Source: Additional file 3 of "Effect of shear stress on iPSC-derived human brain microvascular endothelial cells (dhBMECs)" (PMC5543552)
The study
The authors differentiate human induced pluripotent stem cells (BC1 line) into brain microvascular endothelial cells, grow them as confluent monolayers on fibronectin/collagen IV-coated glass in microfluidic channels, and compare static culture with shear stress of 4 or 12 dyne cm−2 using live imaging.

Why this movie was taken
It is the static control (0 dyne cm−2); the channel is not connected to the flow loop, and medium in static channels was replaced every 24 h. Single panel, phase contrast, 10× objective, no fluorescent marker. One image every 20 min; the printed clock (hh:mm) runs from -06:00 to 41:20. Zero is when flow channels reach full flow after a 6 h ramp; here there is no flow. The imaged region is about 1.5 × 1.2 mm. Scale bar 200 µm. In such movies the authors scored division (daughter cells forming) and apoptosis (pronounced contraction and detachment) by eye; single events span 1–3 frames.

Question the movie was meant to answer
Without flow, what do cell shape, orientation, size, movement, division and loss look like in the monolayer over time?

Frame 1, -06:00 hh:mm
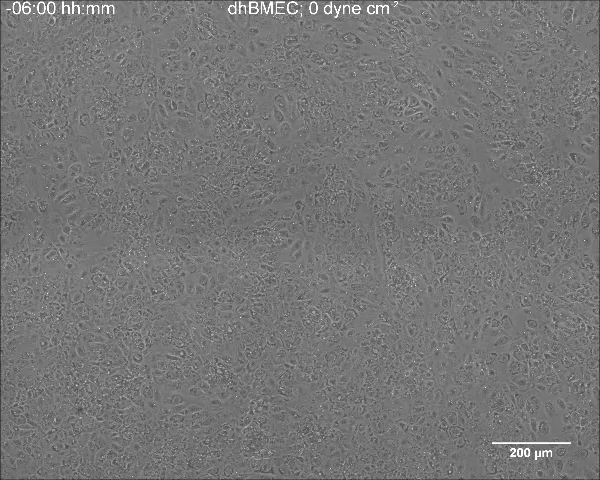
These human brain microvascular endothelial cells, differentiated from iPSCs, form a sheet one cell thick that models the wall of a brain capillary. In such cells, claudin-5, occludin and ZO-1 join neighbours at tight junctions, while integrins grip the matrix, here fibronectin and collagen IV. The barrier lasts only if division replaces lost cells without opening leaks. In the body blood drags on this layer, and in many other endothelia shear elongates and aligns the cells through junctional and cytoskeletal sensors; brain endothelial cells of this kind are reported to keep a cobblestone shape even under flow (PMC5819713). This channel has no flow, so it shows what the cells do from crowding, adhesion and their own motility alone.

At the start, the cells already cover essentially the whole substrate, but unevenly. Tightly packed cobblestone-like areas with granular, phase-bright cytoplasm or debris sit beside smoother zones where oval nuclei lie far apart. Those smooth zones are probably very thin, spread cells, though phase contrast cannot exclude small bare gaps. Short groups of elongated cells lie roughly parallel, notably beside the smooth zone in the close-up, but their direction differs from place to place, so the sheet has no common axis. Some bright specks may be remnants of dying cells; one frame cannot establish division, death or movement.

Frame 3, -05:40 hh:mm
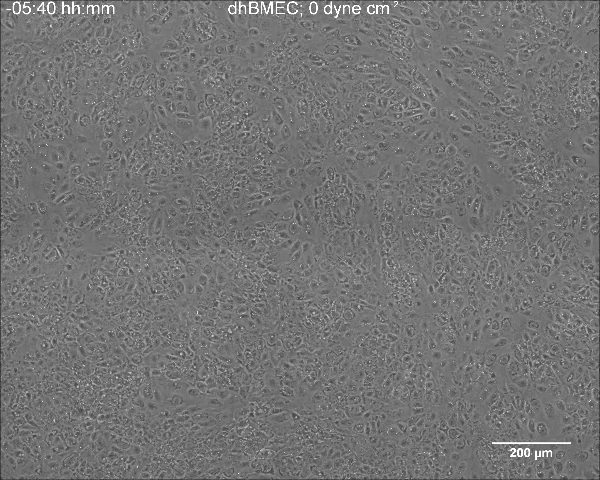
The monolayer holds its arrangement over these 20 minutes, with only small local shape changes. The thin, smooth zone stays open in outline, and the oval cells and the narrow parallel cells beside it keep almost the same neighbours and positions. Attachments to matrix and neighbours probably restrain movement over this interval, although phase contrast cannot show the junctions themselves. One cell at the smooth zone's lower-left margin keeps its bright curved rim, but the dark body beneath becomes smaller, perhaps because the cell is contracting or sliding under a neighbour. Another cell on the left margin gains a closed bright ring about 30 µm across, so it has probably lifted or begun to round up, as cells do before division or loss; the sharper focus could add to this.

Many more nuclei and cell borders are distinct within the crowded patches, most likely from a focus change rather than new cells, so the granular texture there is at least partly densely packed cells. No division or detachment can be confirmed, and the elongated groups still share no common axis.

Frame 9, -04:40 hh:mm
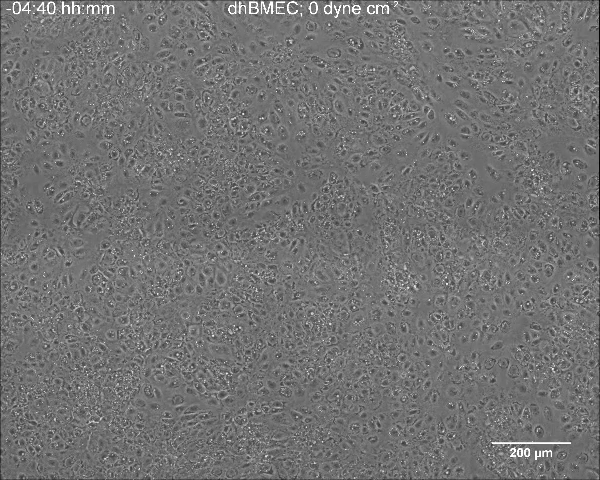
The monolayer is rearranging locally while keeping its cover: cells in the crowded patches appear to draw together as thin, spread cells stretch between them. Beside the smooth zone, neighbouring elongated cells in the crowded patch give way to a tighter, more granular cluster, and a smooth area with few nuclei becomes clearer on the patch's far side. Actomyosin tension passed through cell-cell junctions could do this, but sharper focus on the nuclei may exaggerate it. The oval, granular cell within the smooth zone, in place since the start, barely moves.

The small margin cell dwindles beneath its ridge and is no longer distinct by -04:40, so it contracted or slid under a neighbour. The ringed cell shrinks by -05:20 and its ring then fades without two daughters appearing, which argues against a completed division. Below the smooth zone, a small, dark, compact cell is sharp at -05:00 and missing at -04:40; shrinkage followed by disappearance within 20 minutes fits the loss of a dying cell, although a quick slide beneath its neighbours would look alike.

The fan of narrow cells nearby keeps its neighbours and direction, so movement remains local and no sheet-wide axis emerges. No division or detachment is certain.

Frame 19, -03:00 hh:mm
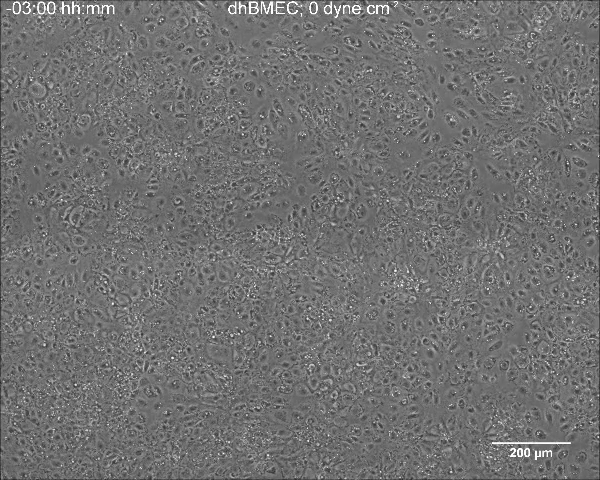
Several crowded patches are condensing into local foci, and neighbouring cells are reorienting around them, so in this sheet without flow, order appears around local centres rather than along a shared axis. Below the smooth zone, a granular knot sharpens from about -04:20, and by -03:20 elongated, phase-bright cells radiate from it and persist at -03:00. A second knot near the middle of the field gains curved, elongated cells along its edge over the same period. The gradual build-up over successive frames favours real rearrangement, though a focus shift on raised cells may contribute.

Actomyosin contraction in the knots, pulling neighbours through adherens junctions, would give this radial pattern. Cells closing around dying neighbours could look similar, but no detachment is resolved. Meanwhile, the solitary oval cell and the fan of narrow cells beside the smooth zone barely move, so the pull seems to act over only a few cell lengths. The cover still looks continuous, and I cannot identify a clear division.

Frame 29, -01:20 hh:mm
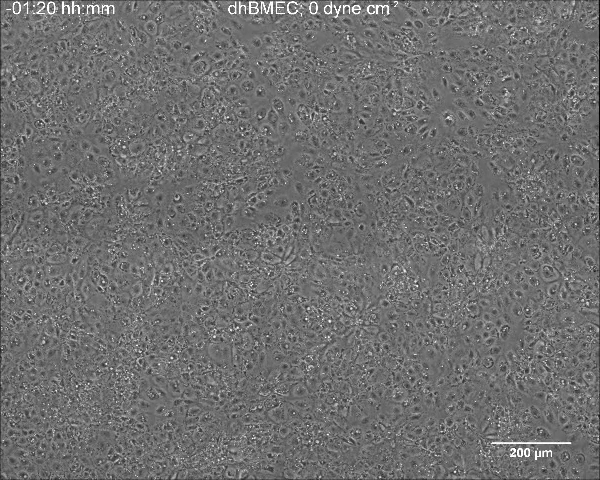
The monolayer keeps reorganising around local foci, but the foci now look like dynamic tension centres rather than knots that simply keep tightening. Below the smooth zone, the older knot loses many of its phase-bright granules and much of its crisp halo of spokes by -02:00, leaving a few broader, smooth, pale cells that persist to -01:20. Its cells have probably relaxed, spread or been squeezed partly above their neighbours, though focus may contribute. Meanwhile, elongated cells converge more clearly on the mid-field knot, and another radial cluster becomes distinct just below and to its right by about -01:40. Uneven actomyosin pull through cell junctions could let one centre slacken as another builds, but phase contrast cannot measure force.

In the upper arm of the smooth zone, two neighbouring oval cells contract from about -03:00, lose their compact outlines by -02:00 and leave only small granular bodies at -01:40. Pronounced contraction over two or three images is what a dying cell would show, so these are candidate losses, although I cannot see either cell detach. A large cell beside the older knot gains a clear, continuous outline, suggesting spreading or a raised border. The solitary granular cell hardly moves. Cover looks continuous, with no shared axis and no division I can confirm.

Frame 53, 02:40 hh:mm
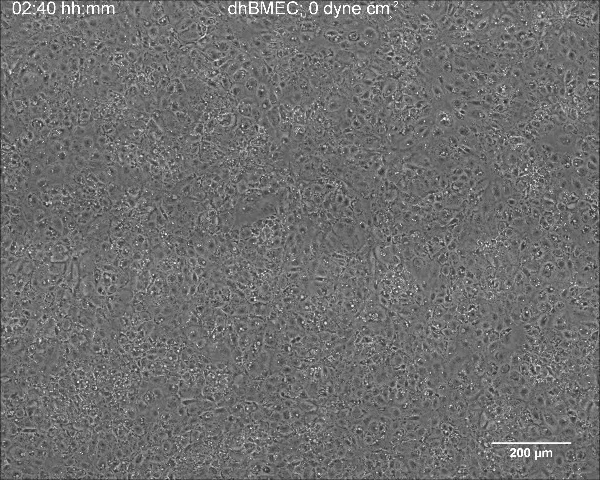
The monolayer keeps remodelling without settling on an axis, and the radial arrangements prove temporary. The spokes converging on the mid-field knot are clear until about -00:40, weaken by 00:00 and are gone by 00:40, while a compact granular cluster beside them persists to 02:40. The radial group below also loses its spokes, and the pale, smooth cells at the older knot give way to granular texture. This supports contraction centres that release within hours, probably as actomyosin tension and junctional pull redistribute, although softer focus late on blurs some cell borders.

Movement is also calming: typical local displacement falls from about 4.6 µm per hour at -02:00 to 3.4 µm per hour at 02:00, probably as crowding and maturing contacts restrain the cells. Crowded cells encroach on the smooth corridor above the mid-field knot, leaving a smaller thin island, so density seems to be evening out locally. New short groups of elongated cells appear elsewhere, in differing directions, and the solitary granular cell barely moves. In the upper smooth zone, textured oval bodies occupy the spot of the two contracted cells from about -01:00, so their loss is uncertain. A small round body with a bright crescent, visible until 01:20, is no longer distinct by 02:00; this could be clearance of a dying cell, but no contraction or detachment is resolved.

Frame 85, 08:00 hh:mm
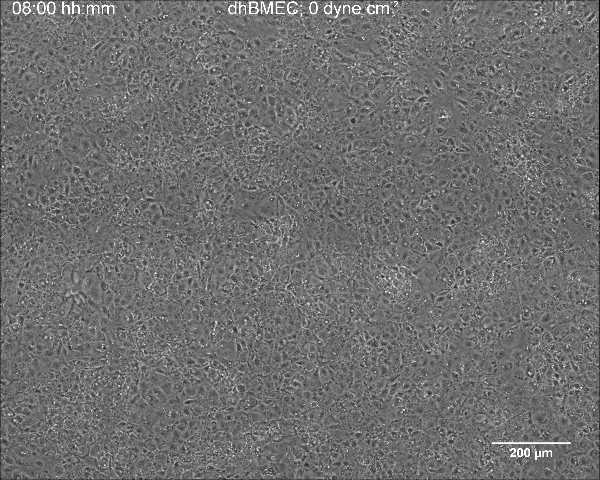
The monolayer is becoming more even while its contraction centres keep forming and, in one case, returning. In the crowded patch up and left of the thin island, many phase-bright granules fade between about 04:20 and 05:20, leaving more uniform, closely packed cells with clearer borders. These cells have probably spread and shared out space; granules may also have been cleared or internalised, and focus may contribute.

Toward the left edge, pale elongated cells gather from about 04:20 and converge into a petal-like rosette by 08:00. The granular knot beside the thin island regains bright, radiating borders by 07:00–08:00, having lost its spokes earlier, so a site can apparently tense, relax and tense again. Another granular cluster, farther right, condenses most around 05:20–06:00, then loosens. Recurring actomyosin contraction could explain this.

A different rosette, in the lower left, has a likelier cause. A cell there darkens and compacts to about 15 µm by 04:20–04:40, its neighbours reach toward it as long spokes from about 05:00, and it is gone by 06:00. This sequence fits a dying cell that contracts and is squeezed out while neighbours close beneath it, a probable cell loss, though its exit from the sheet is not seen.

The thin island and solitary granular cell remain in place, the island somewhat narrower. Cover looks continuous, with no common axis and no division I can confirm.

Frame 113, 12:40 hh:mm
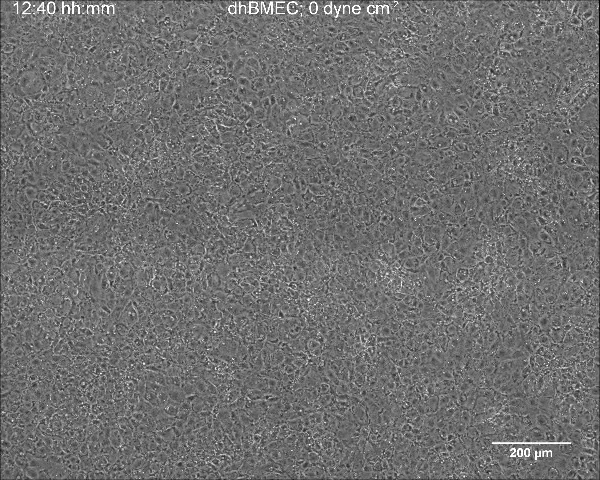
The monolayer is evening out its density: crowded cells have now almost closed the last large thin area in mid-field. The island keeps much of its width until about 10:20, shrinks by 11:00, is a sliver by 11:40, and by 12:40 narrow cells and ordinary-looking borders occupy its place. Neighbours probably crawled or were pushed in by crowding as the thin cell or cells there contracted; closure of a small bare gap would look similar. The smooth zone around the solitary granular cell also fills with distinct oval cells, and I can no longer follow that cell with confidence.

The contraction centres continue to turn over. The knot below the island disperses by about 09:20, and the left-hand rosette fades over the next hour or so, whereas the granular cluster farther right persists throughout. Bright, ridge-like borders emerge in the patch above the island from about 11:00, suggesting that tension or crowding has shifted there. Cover looks continuous, without a common axis, and no division or detachment is resolved.

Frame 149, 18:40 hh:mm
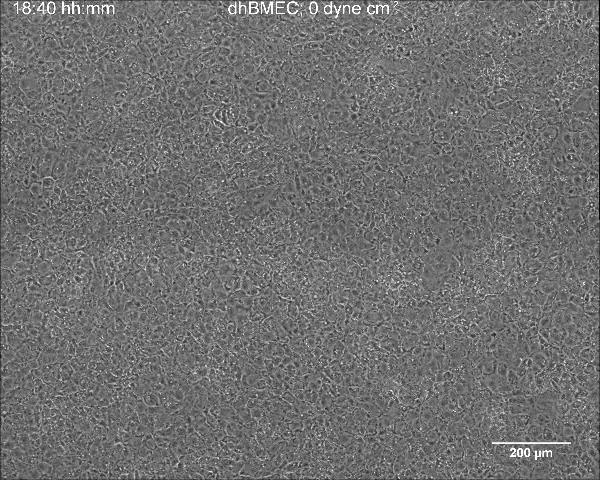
The monolayer is now mostly fine-grained and cobblestone-like and moves more slowly, typically under 3 µm per hour locally, but tension or crowding still reshapes it. In the patch above the former thin island, scattered bright borders draw into a compact cluster by about 14:40–15:40. The cluster dims at 16:40, then returns as a few tight, curved ridges that persist to 18:40. These are probably cells buckling or rising under actomyosin pull and lateral crowding; cells squeezing out a dying neighbour could look similar, but no detachment is resolved.

Toward the upper-left corner, a round cell with a bright rim at 15:20 is replaced at 15:40 by two compact dark bodies about 20 µm apart; the upper one spreads by 17:40. This is what mitotic rounding and separation of daughters would give, so it is a likely division, although without a nuclear marker two neighbours coming into focus cannot be excluded.

Elsewhere the radial knot in the lower middle disperses, while the granular cluster to the right persists, looser. Beside that cluster a smooth area becomes clear by 17:40 and remains at 18:40, probably a cell that has thinned and spread, although a small gap cannot be excluded. Smooth areas now make up well under 1% of the sheet, so such openings are local exceptions to its evening out. A large, smooth, rounded cell near the upper left stays in place throughout, so its neighbours remodel without displacing it. There is still no common axis.

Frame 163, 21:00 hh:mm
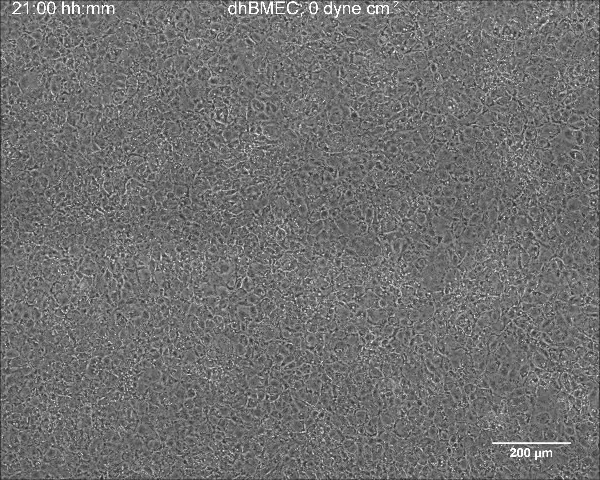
Without flow, the monolayer keeps shifting its sites of tension or crowding while holding its cover. The curved ridges above the former thin island stay tight until about 20:00, then shorten into a compact, ringed cluster that is weaker but still distinct at 21:00, with a few bright borders below it. Cells there have probably begun to settle back as local contraction eases without releasing fully. This slow course argues against a single extrusion, which should finish sooner, though several successive losses could look similar. Meanwhile, a granular focus builds near mid-field around 19:40–20:00 and partly loosens, and another appears in the lower middle by 20:40.

The smooth area beside the right-hand cluster persists without obvious widening, favouring a thin, spread cell over a growing leak. In the upper right, a pair of bright specks lasts the whole interval, so these are more likely retained debris or vesicles than a fresh death. The large rounded cell near the upper left still holds its place. I see no common axis and cannot confirm any division or detachment.

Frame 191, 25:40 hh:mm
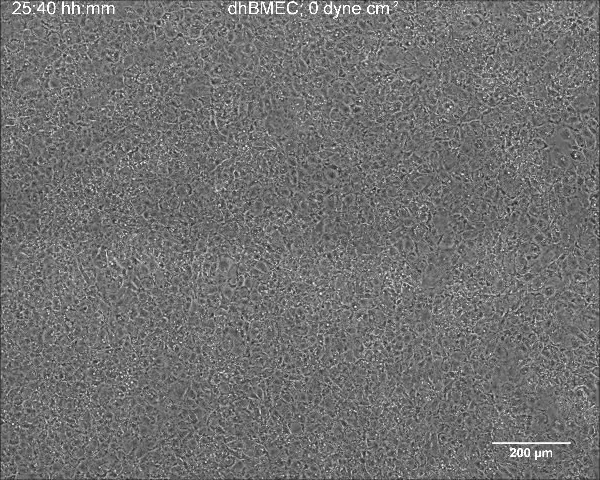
Tension or crowding keeps moving around the static monolayer, yet some sites hold it: above the former thin island the ringed cluster loosens by about 23:00, but curved ridges remain and by 25:00 stand up again as a pair of bright, parallel borders. Cells there are probably still squeezed or pulled by actomyosin, in a changing shape. To the right of that site, a smooth area has opened by 24:00 and persists to 25:40, covering about 2,000 µm², with a few narrow, parallel cells along its upper-left side. Easing pull would let cells there flatten while neighbours stretch along the margin, though a small gap cannot be excluded. The granular foci in mid-field and lower middle also disperse, and another loose group of elongated cells stands out toward the left by 25:40.

Some cells resist this turnover: a large cell with a distinct rounded centre, left of mid-field, stays in place throughout. The right-hand cluster and its smooth neighbour also persist, so remodelling remains patchy. The smooth area beside the retained bright specks is clearer now, probably from spreading. No shared axis appears, and no division or detachment can be confirmed.

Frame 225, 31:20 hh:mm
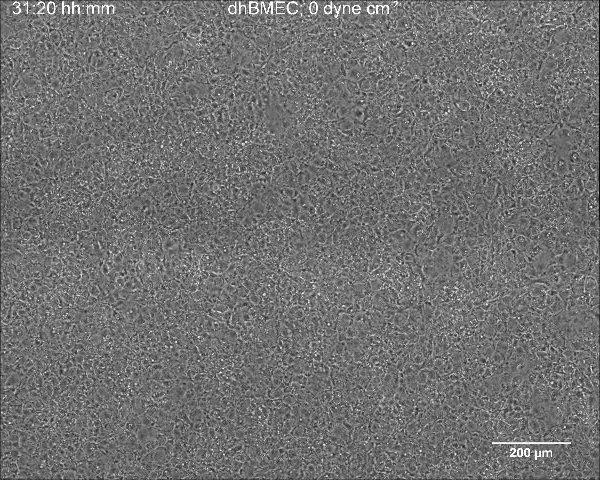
Without flow, the monolayer keeps exchanging narrow, tense-looking cells for spread ones while holding its cover. The ridges above the former thin island, about 150 µm to the left of the smooth area above mid-field, stay bright at 27:20–29:40, then weaken by 30:20 and are lost by 31:20, whereas the smooth area stays open and becomes clearer. The ridged cells were probably squeezed upward by crowding or actomyosin pull, then settled back; a small gap at the smooth area is still possible. The elongated group toward the left disperses within one to two hours.

Between these sites, broad cells with clear outlines stand out around 28:20–30:20, then blur, so spreading is also temporary, though focus may contribute. The large cell left of mid-field loses its distinct rounded centre by about 30:20, so its stability was limited. A small round body nearby persists from 27:20 to 31:20, too long for an ordinary mitotic rounding and more like retained debris. The smooth area near the right edge narrows, probably as neighbours encroach. Toward the upper right, a compact dark body with short radiating borders becomes distinct at 31:00–31:20, perhaps a contracting cell. No shared axis, division or detachment is resolved.

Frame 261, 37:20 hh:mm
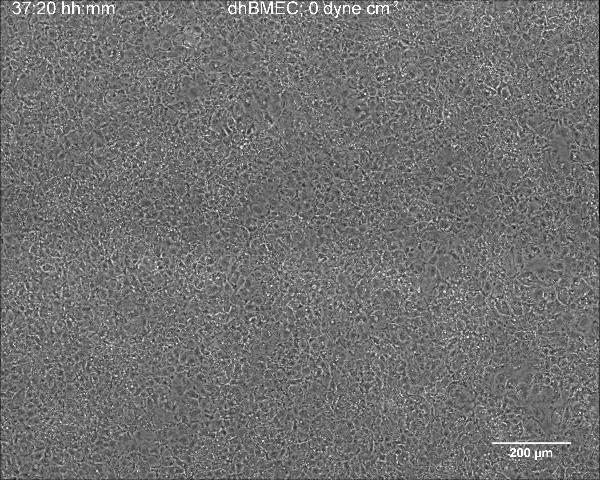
Without flow, the monolayer keeps trading spread cells for crowded ones, and the smooth area above mid-field abruptly shrinks. It covers about 3,000 µm² until 36:20, falls to well under half of that within 20 minutes and is only a faint, streaked remnant at 37:20, as narrow, bright-edged cells gather at its lower-left side. Neighbours probably pressed in as the thin cell there contracted, helped by actomyosin tension, though a small gap sealing would look similar.

Toward the upper right, the compact dark body with short radiating borders shrinks from about 32:00 and is gone by about 33:20. A contracting cell at the centre of a rosette is what extrusion of a dying cell would look like, so this is a candidate loss, although detachment itself is not seen. Elsewhere, a small starburst in the lower right disperses after 33:20. Beside it, a smooth area with fine, elongated streaks becomes clearer from about 34:20 and persists, probably thin cells stretched between pulling neighbours. Also toward the upper right, bright ridged borders appear by 36:20 and remain, suggesting that crowding or tension has shifted there. The smooth area near the right edge persists, so its earlier narrowing did not lead to closure. Cover looks continuous; there is no common axis, and I cannot confirm a division.

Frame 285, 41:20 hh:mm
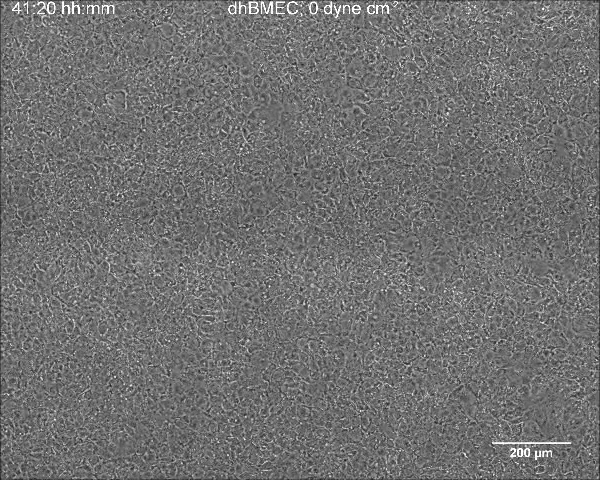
Without flow, the monolayer ends as it has behaved throughout, redistributing tension and crowding locally while keeping its cover. The narrow, bright-edged cells that crowded the site above mid-field mostly loosen, and the shrunken smooth area beside them widens again from about 38:40, regains roughly its former size by 39:00–40:00 and persists to 41:20. Its collapse was therefore temporary, probably because relaxed actomyosin pull lets cells thin and spread again, though a small gap cannot be excluded. To its right, cells gather into a small radial cluster, clearest at 40:40 and looser at 41:20. The ridges toward the upper right give way to a granular focus that then softens.

Other cells hold still: an oval cell left of mid-field keeps its outline and place from 38:40 onward, and the streaked smooth area in the lower right persists. Typical local displacement is about 2.5 µm per hour, less than half its early value, so the sheet is calmer but not frozen. Over the movie, cells stay mostly cobblestone-like, with short-lived elongated groups but no shared axis. A few contractions and one possible division could be picked out, but too few and too uncertain to give turnover rates.

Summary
These iPSC-derived brain microvascular endothelial cells form a continuous, one-cell-thick sheet, held together by neighbour junctions and gripping matrix below. Without flow, adhesion, crowding and probably actomyosin contraction set its local order. At -06:00 density is uneven: crowded, granular patches lie beside smooth zones of thin, spread cells. From about -04:20 to -01:20, cells gather into knots with elongated neighbours radiating from them; several lose their spokes by 00:40, and one regains bright radiating borders by 07:00–08:00. Crowded cells close the last large mid-field thin zone between about 10:20 and 12:40. Smooth areas fall from about 5% of the sheet to about 0.5% by 14:20, and local movement slows from about 5–6 to 2–3 µm per hour.

Remodelling then continues on a smaller scale. Bright-edged ridges above the former thin zone change shape but persist from about 17:40 to 29:40, then disappear by 31:20. A smooth area to their right opens by 24:00, shrinks abruptly at 36:40 and widens again from 38:40. The sheet keeps its cover to 41:20, although phase contrast cannot exclude small gaps.

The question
The movie answers the question partly. Cells stay mostly cobblestone-like, and elongated groups are temporary, local and differently directed; the orientation of the texture is near random throughout. Movement is local and slows over about the first 20 hours, then levels off at 2–2.5 µm per hour; these are displacements of small patches, not tracks of single cells. Cell size varies; spread cells with widely spaced nuclei are common at -03:00, and the texture is finer later, but borders are too indistinct to measure a trend. Division and loss are only glimpsed. A compact cell that vanished at the centre of a rosette (04:20–06:00) is a probable loss, cells that vanished at -04:40 and by 33:20 are candidates, and a rounded cell replaced by two bodies (15:20–15:40) is a likely division. No rates follow from these. Barrier function is not tested.

The same evening out and slowing, and the same lack of a common axis, appear in the authors' movies at 4 and 12 dyne cm−2, so they cannot be put down to the absence of flow. Resistance to elongation under flow is reported for these cells (PMC5819713).

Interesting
First, sites can return to an earlier state: the knot beside the former thin island regained its spokes, and the smooth area above mid-field shrank and widened again. This could mean cycles of contraction and relaxation, or persistent differences in cells or matrix. The recurrence is fairly secure; the mechanism is not. Live myosin and junction reporters, traction force microscopy and brief ROCK inhibition would test it.

Second, the sheet evens out and calms together, by about 14:00–20:00, without losing cover. Rising cell number could jam it, or maturing junctions and matrix grip could slow it. I am fairly confident of both trends, less so of the cause, because focus changes early in the movie. Nuclear tracking, with and without a division blocker, would separate these.

Third, some rosettes may mark extrusion of dying cells and others only contraction. A compact dark centre that vanishes favours extrusion; a rosette that keeps its cells favours contraction. I am unsure how many of each there are. A live caspase reporter with nuclear and membrane labels would sort them, and a local tracer-leak assay would show whether the barrier stays closed.

